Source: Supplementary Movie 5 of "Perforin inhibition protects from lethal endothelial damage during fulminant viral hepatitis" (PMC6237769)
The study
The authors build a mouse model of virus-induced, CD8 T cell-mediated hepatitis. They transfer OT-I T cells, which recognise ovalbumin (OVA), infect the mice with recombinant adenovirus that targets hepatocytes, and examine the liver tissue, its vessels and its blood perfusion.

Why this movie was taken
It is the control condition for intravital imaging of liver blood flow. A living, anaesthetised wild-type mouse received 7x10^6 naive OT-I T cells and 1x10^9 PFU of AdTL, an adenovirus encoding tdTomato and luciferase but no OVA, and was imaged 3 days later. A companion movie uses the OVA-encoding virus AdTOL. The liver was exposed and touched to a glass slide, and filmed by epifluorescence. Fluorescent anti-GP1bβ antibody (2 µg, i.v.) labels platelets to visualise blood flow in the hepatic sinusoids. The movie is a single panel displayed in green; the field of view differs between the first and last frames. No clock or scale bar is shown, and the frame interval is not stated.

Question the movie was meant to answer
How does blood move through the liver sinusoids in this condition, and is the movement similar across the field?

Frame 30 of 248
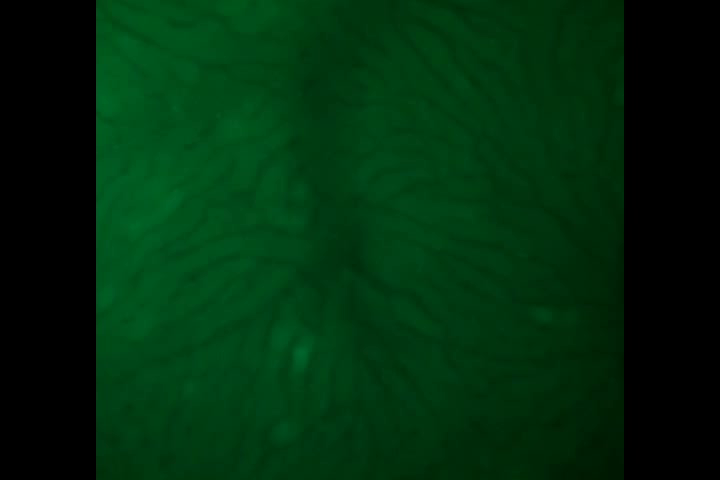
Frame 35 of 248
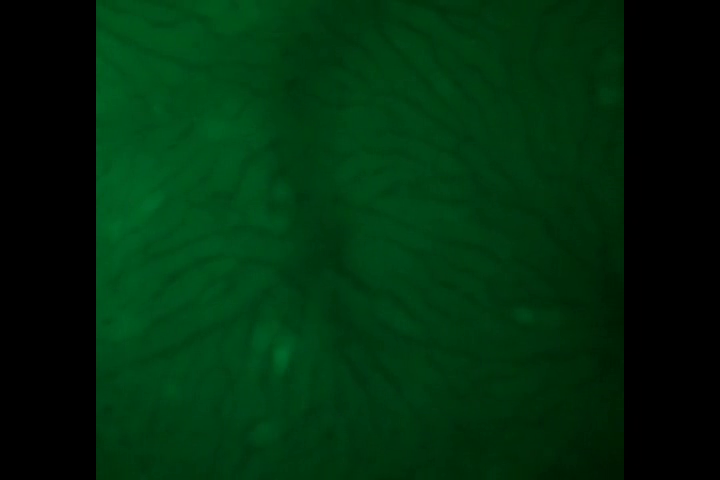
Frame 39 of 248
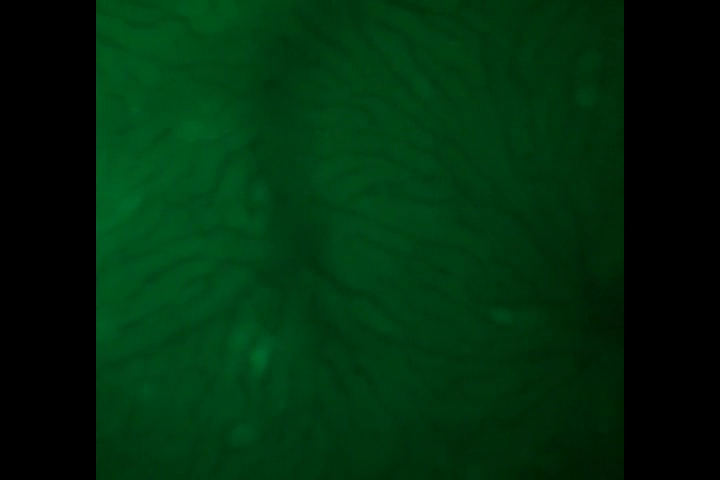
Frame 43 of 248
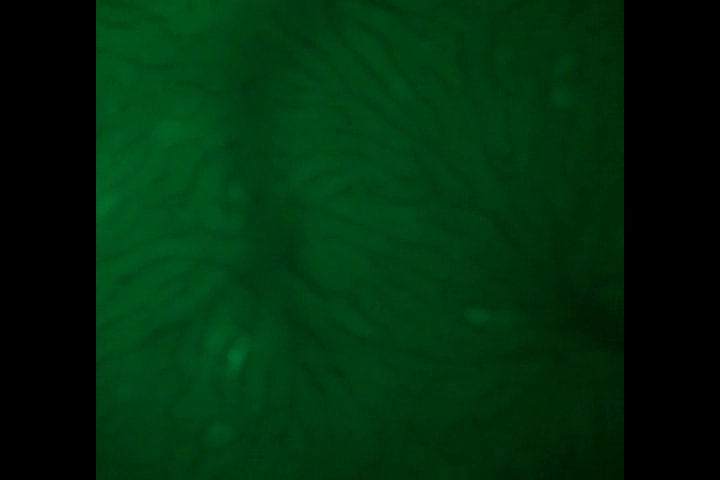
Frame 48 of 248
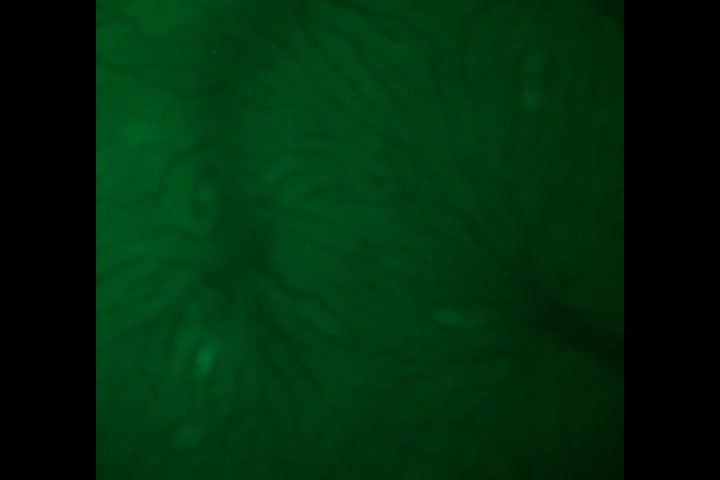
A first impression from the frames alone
Breath-like tissue excursions recur at nearly equal intervals and could serve as an internal clock. The notes record brief dip-and-recover excursions near frames 18-22, 76-84, 140-145 and 204-210. Their midpoints are about 60-64 frames apart, and this regularity was not remarked on. The next would fall near frame 270, after the movie ends, so no expected event is missing. Regular, brief, fully recovering displacement is what breathing produces in an exposed liver. If the animal's breathing rate was recorded, the unstated frame interval follows: at one breath per second, for example, the rate would be about 60 frames per second. Platelet speeds in plate spacings per frame could then be converted to time, and the AdTL and AdTOL movies compared. Only four events support the regularity, and aliasing or dropped frames are possible.

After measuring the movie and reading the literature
Breathing jolts the liver films regularly
Four brief, near-identical jolts in this film of a living mouse liver are most likely breaths, and similar jolts occur in all five other films, but breathing rate varies too much and no record of it was found, so they cannot serve as a reliable clock.

First, what cannot be shown: no breathing trace, breathing rate or frame interval was found in the paper's searched text or supplements, so the cause is inferred. The one test of the clock that could be run came out against it.

The reader saw something real. After registering every frame, the liver surface shifts up by four to five pixels and settles back 4 times, with onsets at frames 18, 76, 140 and 204. Each excursion rises in two or three frames, decays over ten to fifteen, stands about fifty times above registration noise and moves all four quadrants. The fourth occurs with the field at rest, so sliding the field does not produce it. The sideways component varies between events, partly because the slide contaminates it.

Breathing is the most likely cause. A quick jolt followed by a long rest is how mice breathe under inhaled anaesthetic, a pattern that liver CT gating relies on (PMC9299429). The AdTOL film shows 4 such events in a constant direction. In all 4 Evans blue films, at organ scale with the abdomen open, the liver jolts repeatedly by tens of pixels. One detector counts 47 events in 6 of 6 films.

The regularity is moderate: 57.5, 64.0 and 64.3 frames here, 60.3, 58.8 and 58.1 in AdTOL. Three intervals per film establish little. In 3 of 6 films the interval changes about twofold (TNF, AdGL, AdGOL), though dye injection may itself disturb breathing. Published mouse rates span about 60 to 183 per minute by anaesthetic, and physiology drifts at constant dose. One breath per second, hence 60 frames per second, is arithmetic on an assumption.

One useful detail emerged. While the field slides, successive steps alternate two to one in 57 of 57 pairs. Successive frames are therefore not equal steps of capture time; the file may have lost about every third source frame (inference). Speeds should be measured over pairs of frames. The cadence shifts the breath intervals by less than 0.2 frames, so it does not explain the short first interval.

Image displacement has already been used to identify respiration in abdominal intravital movies with a known time base (PMC6037484). This is an ordinary motion artefact of a live animal: correctly spotted, plausibly explained, a caution for anyone measuring platelet speed here, but neither a calibration nor new biology. Whether sinusoidal flow changes with each breath remains untested.

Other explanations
1. Stage or operator movement: about 3%. For: the field slides along x in frames about 13-73 and 99-175, probably by stage movement (inferred), and the sideways part of the excursions varies. Against: the fourth (204) comes with no slide, all four share a waveform in y, and AdTOL shows it without a long slide.
2. Compression or editing artefact: below 1%. A 15-frame spike in residual decorrelation exists, but the excursions do not share its period and displace real structures for over 10 frames.
3. Heartbeat, aliased: about 1%. A smooth decay with flat rests is not what aliasing gives. With a positive control, an injected 5-frame-period rhythm of 0.1 px or more is recovered in quiet frames 212-247 and 0.05 px is not; so no rhythm above about 0.1 px at that period. Other periods, and aliased ones, were not tested.
4. Peristalsis or muscle twitch: about 2%. The brief stereotyped waveform makes it unlikely; not excluded.

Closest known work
All opened at keyword passages only, not read in full.
PMC6037484 (Galene; nearest): displacement traces from intravital movies through abdominal windows, with spectra assigning 0.2-2.2 Hz motion to respiration and 5.4 Hz to heartbeat. Same measurement; there the time base is known.
PMC9299429: image-derived respiratory gating of mouse liver CT; short gasping breaths, long rests. Same principle; other modality.
PMC3543396: breathing artefacts in two-photon movies; says isoflurane-anaesthetised animals 'often do not breathe regularly', against a clock.
PMC7187339: review of motion artefacts in intravital imaging.
PMC10130671: mouse respiration rate falls with isoflurane dose; physiology drifts at constant dose.
PMC8222234: respiration rates under two anaesthetics.
Left as new: only the intervals in these particular movies and their uneven frame cadence.

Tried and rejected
Residual decorrelation after registration, to ask whether flow changes during a breath: dominated by 15-frame spikes and slide blur in the main movie; rises at breath onset in AdTOL, where movement blur or resampling could explain it. No claim. 
Heartbeat spectrum: no consistent peak; with injected control, sensitivity is about 0.1 px at a 5-frame period only. 
Defocus: filtered-image SD shows no consistent drop at the excursions, so no out-of-plane motion is shown; not a sensitive test. 
First peak picking in Movie 4 chose the wrong sign; a detector testing both signs found 7 events, agreeing within a frame with minima read from the plot. 
The uneven frame cadence is shown only for the main movie; AdTOL has a similar parity bias (frame-difference medians 0.54 against 0.44; step sums 36.9 against 23.0) but no long slide to prove it. 
Container frame rate could not be read from decoded frames.

